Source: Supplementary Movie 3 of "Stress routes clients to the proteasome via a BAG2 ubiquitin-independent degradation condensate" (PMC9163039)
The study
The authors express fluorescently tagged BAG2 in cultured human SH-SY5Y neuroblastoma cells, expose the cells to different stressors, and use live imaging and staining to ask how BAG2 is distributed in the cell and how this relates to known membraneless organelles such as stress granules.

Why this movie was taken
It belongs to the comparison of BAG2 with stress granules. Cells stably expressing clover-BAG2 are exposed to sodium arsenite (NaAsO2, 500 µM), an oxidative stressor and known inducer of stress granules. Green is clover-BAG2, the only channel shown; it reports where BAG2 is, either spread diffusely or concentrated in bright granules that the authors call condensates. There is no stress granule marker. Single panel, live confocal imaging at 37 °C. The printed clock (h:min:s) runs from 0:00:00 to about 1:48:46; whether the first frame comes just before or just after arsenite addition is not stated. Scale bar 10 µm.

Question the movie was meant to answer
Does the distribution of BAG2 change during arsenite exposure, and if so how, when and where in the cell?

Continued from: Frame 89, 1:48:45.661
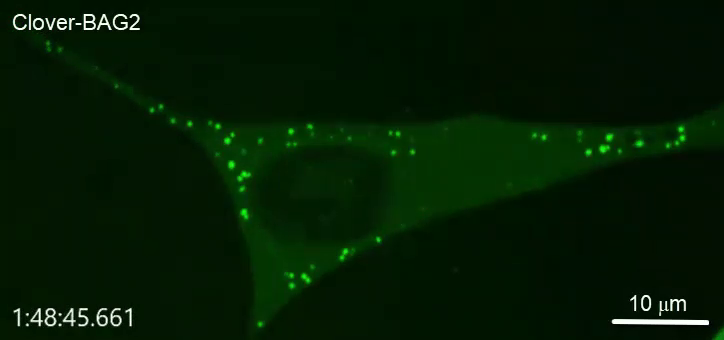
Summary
BAG2, an Hsp70 co-chaperone in other work, occupies a dim cytoplasmic pool and roughly a hundred compact granules in this neuroblastoma cell, with little in the nucleus. The granules are already present at 0:00, so prolonged arsenite exposure is not needed to form them. Only eleven distinct images, about ten minutes apart, make up the movie, so brief events may be missed.

To 0:41 the cell remodels gently, its narrow process drawing inward and carrying granules along. Their distribution hardly changes, except that one pair beside the nucleus converges and appears to fuse by 0:31. The cell then contracts strongly, its footprint shrinking by about 14% by 0:51, a further 17% by 1:01 and 8% by 1:10, and little afterwards. Granule signal disappears over the same period: several granules in the broad process beside the nucleus fade at 0:51, many more by 1:01 and 1:10, and a few more by 1:20, 1:30 and 1:40. By the end that cytoplasm is almost empty, while granules persist in the narrow process, around the rest of the nucleus and in the distal broad process. I saw no return and no new condensates. The lost granules may have disassembled or left the focal plane.

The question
The movie answers partly. The visible distribution of BAG2 does change, late and in one region: the 0:00 and 0:30 frames show a granule-filled broad process, 0:50 the first local fading, 1:19 extensive loss and 1:48 near-emptiness there. The authors describe this as granule clearance. BAG2 forms no visible new condensates, unlike the assembly expected of arsenite-induced stress granules. New condensates can be seen with this reporter: in the companion movie of hyperosmotic stress, a cell with mostly diffuse BAG2 fills with granules within about seven minutes of sucrose.

Whether the lost granules dissolved is unresolved. The diffuse pool dims slightly throughout the cell where release should brighten it, and loss coincides with contraction. Arsenite as the cause is also unproven, with one cell, no untreated control and an uncertain addition time. Without a stress granule marker, distinctness from stress granules is suggested, not shown.

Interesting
First, granule loss is regional, although bath-applied arsenite should reach the whole cell. Local chaperone activity or ATP supply might favour disassembly there. Alternatively, that cytoplasm may have thickened out of focus: a dark, probably organelle-bearing patch there fades along with the granules, while similar patches in the distal process stay distinct. I am sure of the pattern, not its cause. Fast z-stacks with a cytoplasmic volume marker, in treated and untreated cells, would separate these.

Second, one pair apparently fuses while several other close pairs and clusters stay distinct for tens of minutes, even as the cell contracts. In the companion fusion movie of the same cell line, touching granules merge over minutes. The unmerged contacts could be more viscous, tethered or surface-stabilised, or merely overlap in depth. My confidence is moderate for both observations and low for material state. Photobleaching recovery and rapid, super-resolved 3D imaging would test this.

Third, the cell contracts as the nuclear outline shrinks by about a quarter and, at the height of contraction, blurs toward the emptying side. Actomyosin tension or weakening adhesion could deform the cell and nucleus, but a changed plane could mimic the nuclear change. I am confident of contraction only. Myosin inhibition with membrane and nuclear markers would test its cause and whether granule loss depends on it.

